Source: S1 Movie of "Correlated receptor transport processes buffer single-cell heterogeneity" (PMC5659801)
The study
The authors combine live 3D confocal imaging, image segmentation and mathematical models to measure how EpoR and its ligand Epo move between plasma membrane and cell interior in individual human H838 lung cancer cells.

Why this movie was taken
It shows the segmentation of one example cell at all time points. The cell stably expresses EpoR-GFP and a membrane marker, MyrPalm-mCherry; fluorescent Epo-Cy5.5 (4.2 nM, 10 U/ml) was added after the first stack. These are computed 3D renderings, not raw fluorescence. Top: membrane region (transparent grey, from the mCherry signal) over EpoR-GFP-containing vesicles (green). Middle: EpoR-GFP vesicles alone. Bottom: Epo-Cy5.5-containing vesicles (red; panel order and colour matched to the paper's figure, where Cy5.5 is purple). 34 frames; the clock appears to be hours:minutes, 00:00 to 05:00. Stacks (26 planes, 0.7 µm steps) were taken every 5 min for 30 min, then every 10 min. No scale bar.

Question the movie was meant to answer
After ligand is added, do the amount and location of segmented receptor and ligand signals in the cell change, and if so when?

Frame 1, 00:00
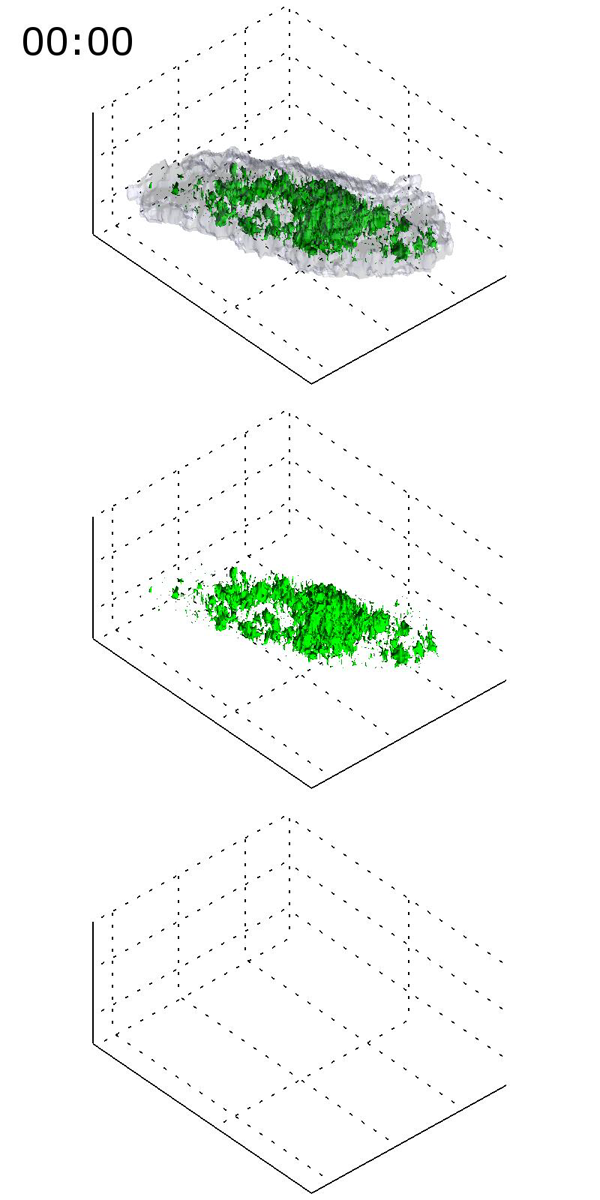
This H838 lung cancer cell already holds a large internal store of erythropoietin receptor before it meets any ligand. EpoR-GFP fills a dense central mass with smaller clusters spreading toward both ends of the elongated cell, all within the boundary marked by MyrPalm-mCherry. The mass is probably receptor crowded in Golgi and endosomes near the nucleus, with some perhaps in the ER, and the receptor-poor gap beside it could be part of the nucleus, though no organelle marker confirms either. The segmentation merges neighbouring compartments, so one clump need not be one vesicle.

From other work, EpoR is made in the ER, passes through the Golgi with JAK2's help, and keeps only a small fraction at the surface, where it is continually internalised and replaced. Epo binding activates JAK2 and STAT5 signalling; the complexes are then endocytosed, and ligand and receptor are recycled or degraded in lysosomes.

The Epo-Cy5.5 rendering is empty, as expected because ligand is added only after this stack. This is therefore the baseline: internal receptor here cannot be a response to added Epo. Any Epo-Cy5.5 appearing inside later will report uptake, whereas EpoR-GFP change must be judged against this existing pool, since the tag also labels newly made receptor.

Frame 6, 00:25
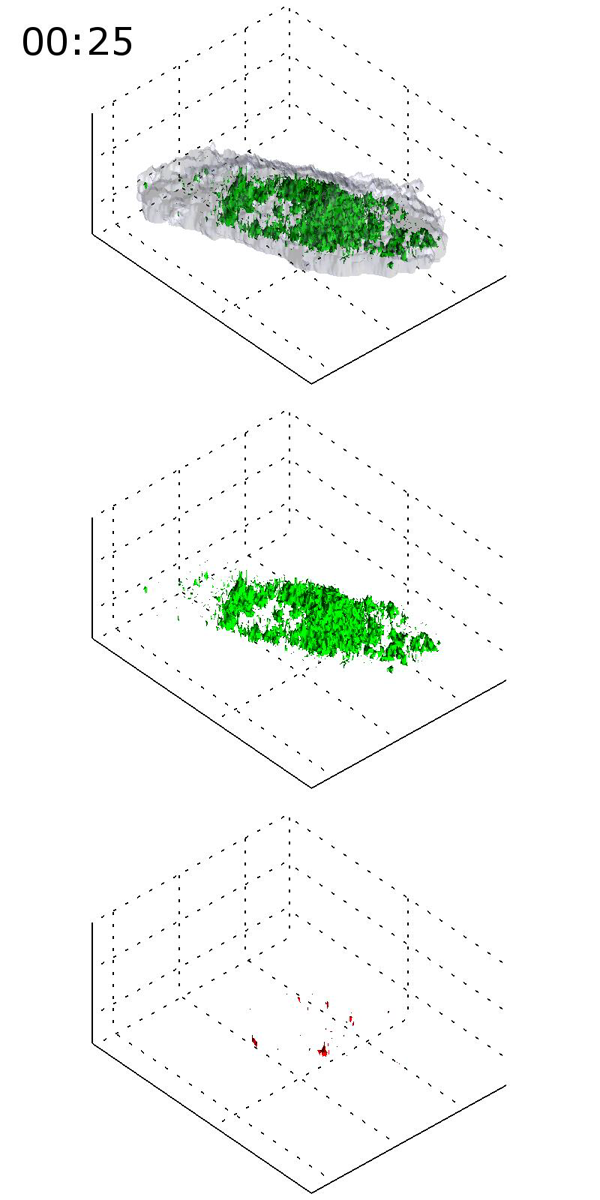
The cell has begun to take up Epo. After ligand addition, the Epo-Cy5.5 rendering stays essentially empty through 00:10, shows the barest specks at about 00:15 to 00:20, and holds a handful of small clusters by 00:25. Receptors at the surface are probably binding Epo and carrying it into endosomes, which fuse or collect more cargo until they pass the detection threshold. The delay therefore need not mean that binding or endocytosis starts late; in other work both begin within minutes. With few receptors at the surface, early vesicles would carry little dye.

The clusters lie scattered within or along the edge of the EpoR-rich region in this view, but overlap in projection cannot show that they share compartments with EpoR-GFP.

The receptor store reshuffles between stacks without a clear net gain or loss, as expected if the ligand-bound receptor entering is small beside the existing pool. Its receptor-poor gap persists, which fits a nucleus but does not prove it.

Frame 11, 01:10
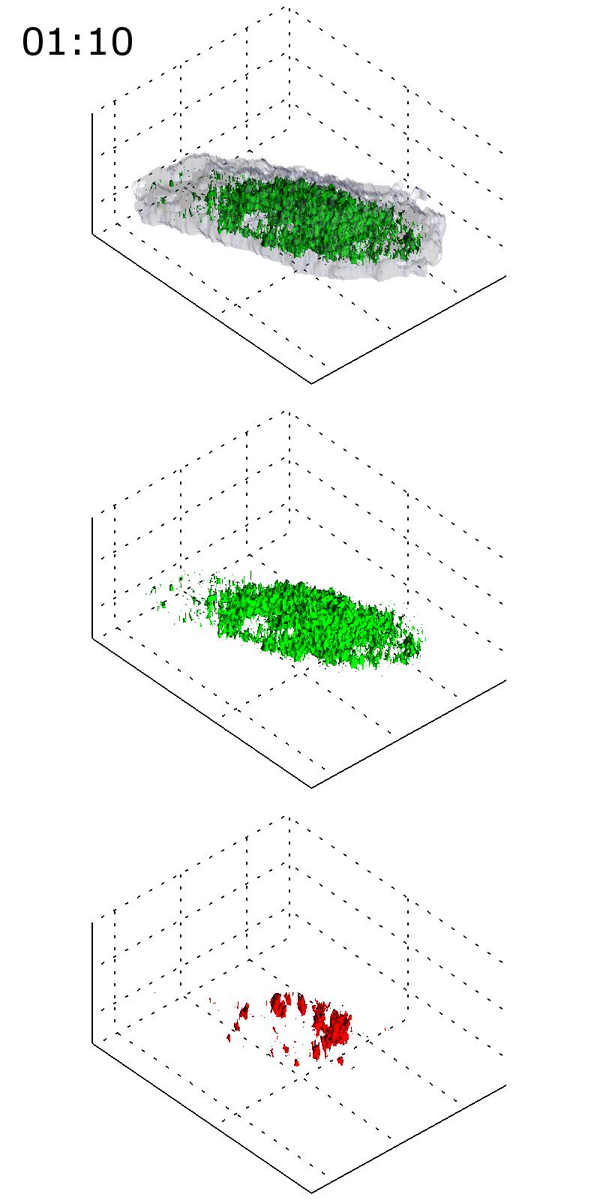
The cell is now steadily accumulating Epo. Its few faint clusters change little at 00:30, then multiply and enlarge through 00:40 and 00:50, and by 01:00 to 01:10 include a large clump within the EpoR-rich region. Fresh receptor probably keeps reaching the surface and carrying in ligand, while endosomes fuse and gather centrally. In other work, rapid EpoR turnover sustains Epo uptake this way. Growing clusters mean internalised ligand is outpacing its loss, though fusion alone also lifts dim vesicles over the detection threshold.

The Epo-containing compartments form a loose arc around a ligand-poor centre, suggesting late endosomes or lysosomes beside the nucleus, a guess without organelle markers.

The EpoR store looks fuller: its gap nearly closes by 01:00 and is only partly open at 01:10. Internalised, newly made or redistributed receptor could fill it, as could shifts in segmentation. The gap is therefore weaker evidence for a nucleus than I suggested, although receptor lying over a nucleus could hide it.

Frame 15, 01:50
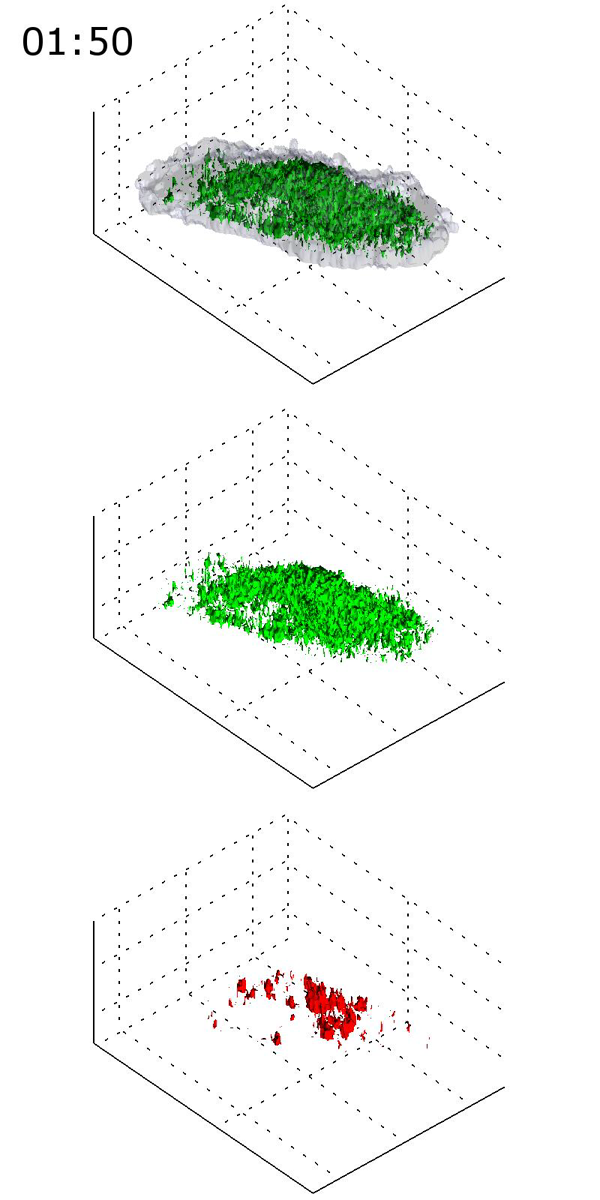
The cell keeps gathering internalised Epo, now mostly by enlarging one central depot. The area covered by Epo-Cy5.5 grows by about a third between 01:10 and 01:50, nearly all of it in the largest cluster, which consolidates to 01:40 and then looks looser but no smaller. Smaller clusters around it shift from stack to stack. Endosomes are probably carrying ligand inward along microtubules and fusing or crowding there. In other cells, late endosomes and lysosomes collect beside the nucleus this way. Dye may also persist after Epo is degraded, so the depot need not hold only intact ligand.

Epo specks toward the far end of the cell, barely visible at 01:10, become small clusters by 01:40 to 01:50. They may be newly loaded vesicles, meaning uptake continues, though some sit near the detection threshold.

The EpoR store expands too, covering nearly a fifth more area than at 01:10 while the MyrPalm-mCherry silhouette grows only about 5%. Newly made, retained or redistributed receptor could do this, as could drift in segmentation. Its receptor-poor gap varies but reopens in roughly the same place, near the ligand-poor centre of the Epo arc. That shared exclusion restores some support for a nucleus there.

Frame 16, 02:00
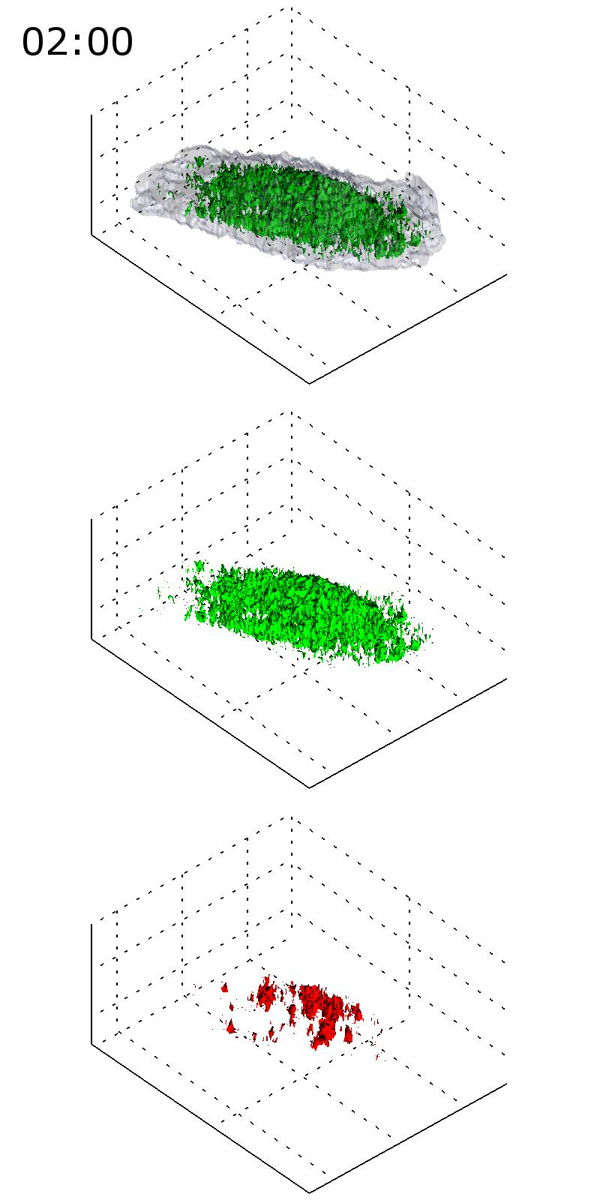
The cell holds on to its internalised Epo while its receptor store rearranges around it. The central Epo-Cy5.5 depot is about as large as at 01:50, and a smaller cluster toward one end now looks fuller, probably through local fusion or crowding of endosomes. Only a few specks remain toward the opposite end. They may have moved inward and merged, or dropped below the detection threshold, so they are weak evidence for continuing uptake.

EpoR-GFP now covers almost all of the receptor-poor gap without covering more of the cell overall. The closure in these ten minutes therefore looks more like rearrangement than a burst of synthesis or uptake: vesicles or ER-held receptor spreading over a nucleus, a slight change in cell shape, or segmentation crossing its threshold. It nevertheless continues about an hour of gradual filling. Because the gap has closed and reopened before, one stack cannot show whether this closure will last.

The MyrPalm-mCherry boundary loses small bumps and changes shape at its ends, suggesting modest surface remodelling that need not be a response to Epo.

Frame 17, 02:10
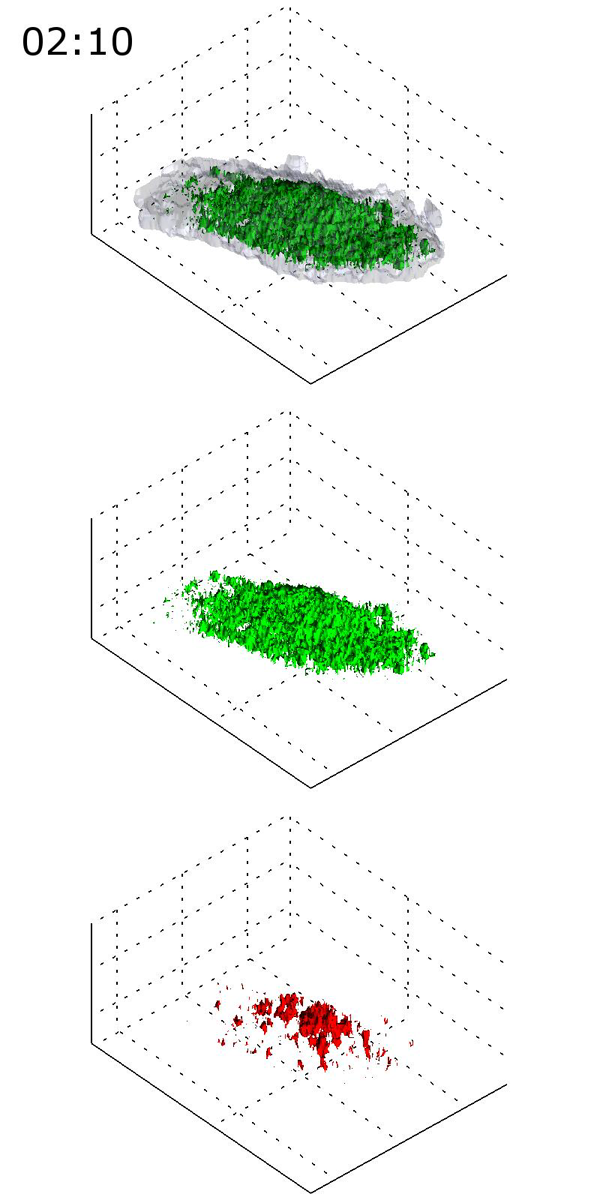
The cell adds to its internalised Epo while ligand-bearing compartments spread outward from the central depot. Area covered by Epo-Cy5.5 rises by roughly an eighth in ten minutes, as the main cluster joins neighbours, its trailing arm breaks up, and specks and small clusters reappear toward both ends of the cell. Endosomes could be fusing at the centre while others bud off, disperse or arrive freshly loaded from the surface. The larger covered area makes continuing uptake more likely than simple reshuffling, although dispersal of crowded vesicles, or dim ones crossing the detection threshold, would also enlarge it.

The EpoR store stays dense and its former gap remains filled for a second stack, so the filling is less likely to be a one-stack segmentation flicker, though a lasting gain is still unproven.

The MyrPalm-mCherry boundary gains bumps along one side and near one end. These could be small blebs or ruffles, or bits of neighbouring membrane captured by the segmentation, and nothing ties them to Epo.

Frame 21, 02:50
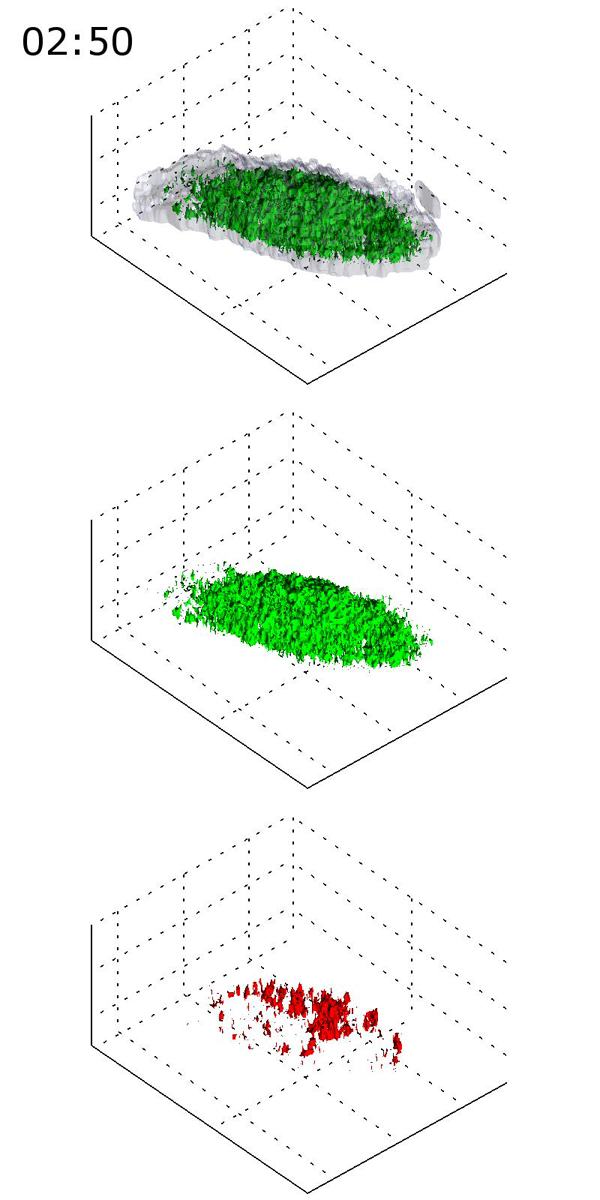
The cell now keeps a fuller EpoR store and spreads its internalised Epo through more compartments. EpoR-GFP covers the former gap in every stack from 02:00 to 02:50, so the filling is persistent. Continued synthesis, slower receptor loss or redistribution over the nucleus could each sustain it. So could a drift in segmentation, and the dense outer surface hides whether the interior is filled.

The main Epo-Cy5.5 depot persists, while smaller clusters become more numerous, shift, and by 02:50 line up in a loose ring around a ligand-poor centre. Epo coverage steps up at 02:20 and then varies without trend, ending about an eighth above 02:10. Uptake may therefore be only slightly ahead of recycling and degradation, though half an hour is too short to call a balance. The ring fits endosomes and lysosomes around a nucleus. EpoR now overlies that centre without matching Epo, suggesting that much of the receptor store, perhaps in ER or Golgi, carries little ligand.

MyrPalm-mCherry fragments beside the cell come and go, probably blebs, debris or neighbouring membrane.

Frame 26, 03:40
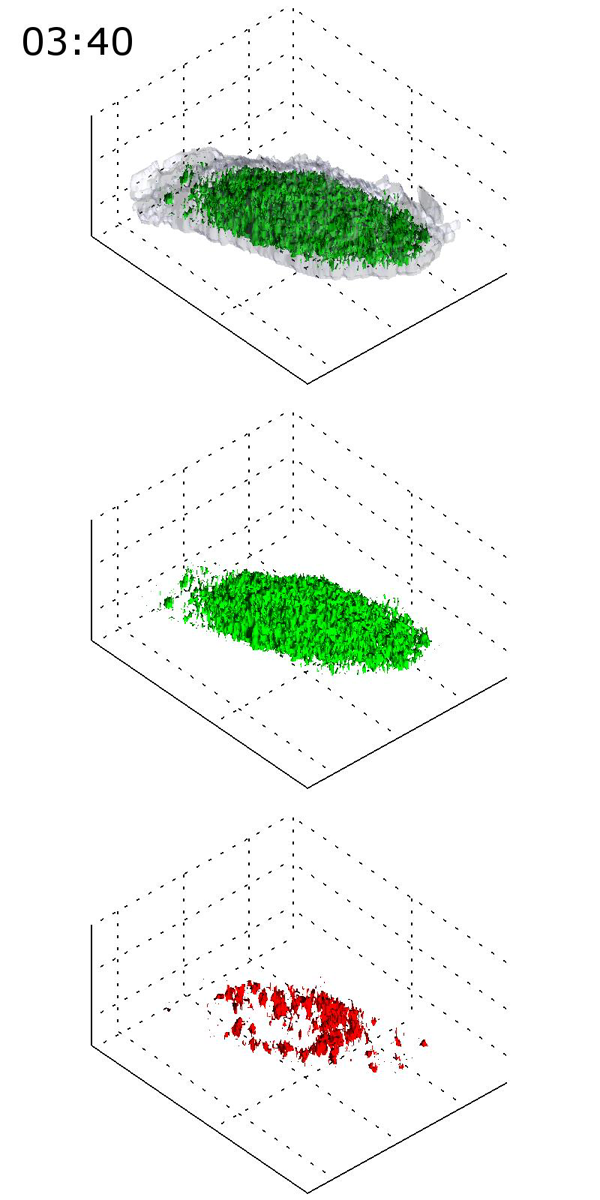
The cell accumulates more Epo while rearranging the compartments that carry it. Epo-Cy5.5 coverage climbs unevenly from 02:50 and is nearly a third larger by 03:40, as the compact central depot becomes a curved band and, with the smaller clusters, forms a clearer, nearly closed ring. Uptake is probably still outpacing recycling and degradation, or dye is being trapped in lysosomes; dispersal of crowded vesicles could add to the covered area. Endosomes and lysosomes are probably moving, fusing and separating around an obstacle. The ligand-poor centre keeps roughly its place, which favours a nucleus, still unmarked.

The EpoR store stays dense and covers slightly more area, so Epo has caused no visible net depletion; synthesis probably replaces receptor that is degraded.

Near one end of the cell, a small EpoR-GFP cluster stands apart from 03:20 to 03:40, and at 03:40 an Epo speck lies at the matching position. Being isolated, this pair is better evidence than the crowded centre for ligand and receptor sharing a vesicle, though projection and one stack cannot prove it.

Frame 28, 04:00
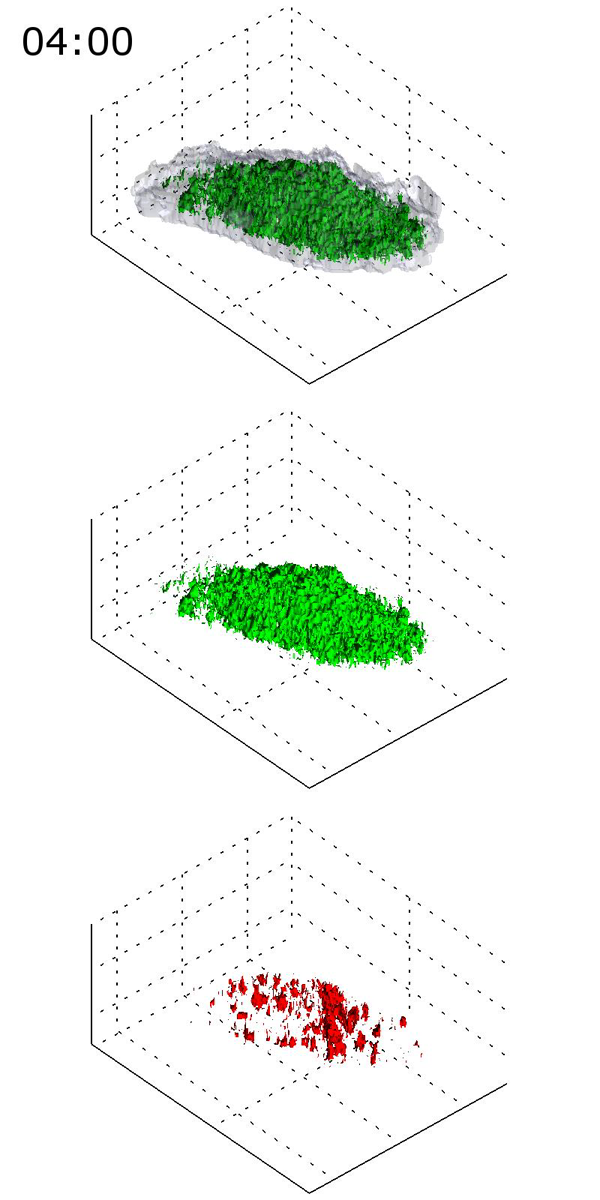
The cell redistributes its Epo-bearing compartments, and its ligand load pauses after the rise to 03:40. Epo-Cy5.5 coverage stays within about 6% over these twenty minutes, too short a pause to tell balanced uptake and loss from ordinary variation. Clusters scatter into the ring's interior by 03:50, and by 04:00 the main depot is a narrow band across the cell, with separate clusters on both sides. Endosomes and lysosomes are probably moving and fusing along the edge of some obstacle. The ligand-poor centre is smaller but not gone, so the nucleus remains plausible; clusters passing above or below it would also shrink the gap in projection.

The EpoR store stays dense and by 04:00 reaches toward the end where a small cluster stood apart, joining that region to the main mass. Vesicles moving outward, or local signal crossing the threshold, could bridge the space, and the MyrPalm-mCherry outline also shifts, so cell shape may contribute.

The Epo speck I paired with that isolated cluster is absent at 03:50 although the receptor cluster remains, so it is weak evidence for a shared vesicle.

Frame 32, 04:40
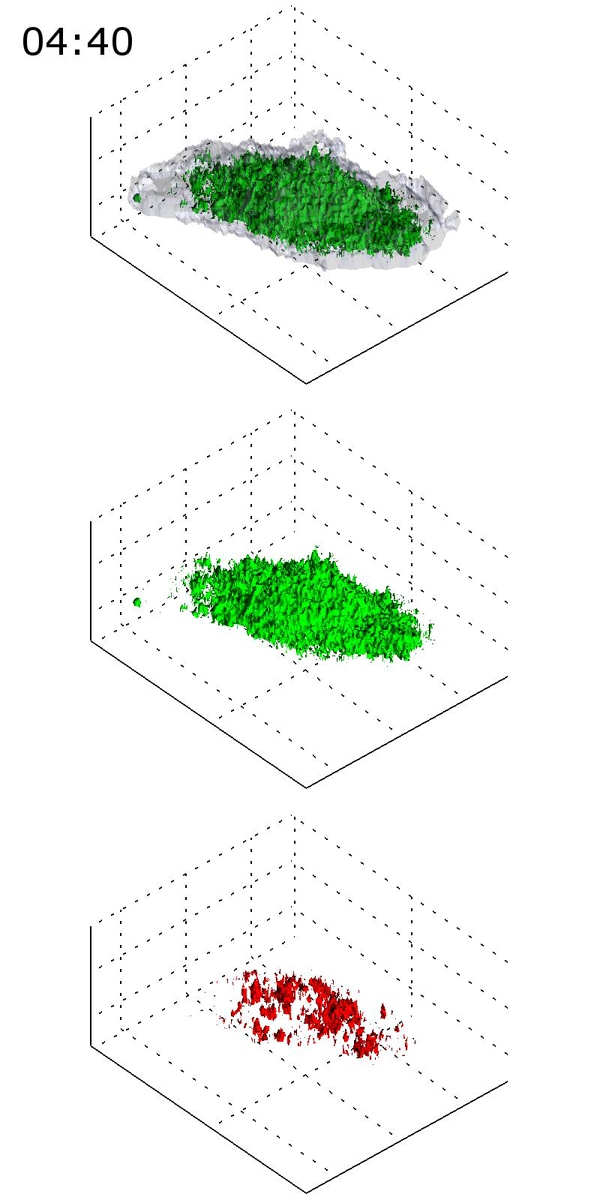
The cell regroups its Epo-bearing compartments while its ligand load stays roughly level, extending the pause that began at 03:40 to an hour. Uptake may now be nearly matched by recycling and degradation, although projection would hide growth inside overlapping clusters. The narrow Epo-Cy5.5 band gathers into a compact depot from 04:10 to 04:30, then by 04:40 joins neighbouring clusters in a broad arc around a small ligand-poor space. Endosomes and lysosomes are probably moving along microtubules, crowding and fusing. The space again allows for a nucleus.

At 04:10 one EpoR-GFP clump juts from the edge of the receptor mass toward the membrane boundary, with an Epo cluster at the matching position; both are gone at 04:20. Endocytosed ligand with its receptor would look like this, but one projected stack cannot prove a shared compartment.

The EpoR store remains dense, so more than four hours with ligand has caused no visible net depletion. Its extension toward one end breaks into loose clusters at 04:10 and 04:20. Small EpoR-GFP clusters appear near that tip at 04:30, and one lies at the membrane boundary at 04:40, with no matching Epo. It could carry newly made or recycling receptor, or ligand too dim to segment.

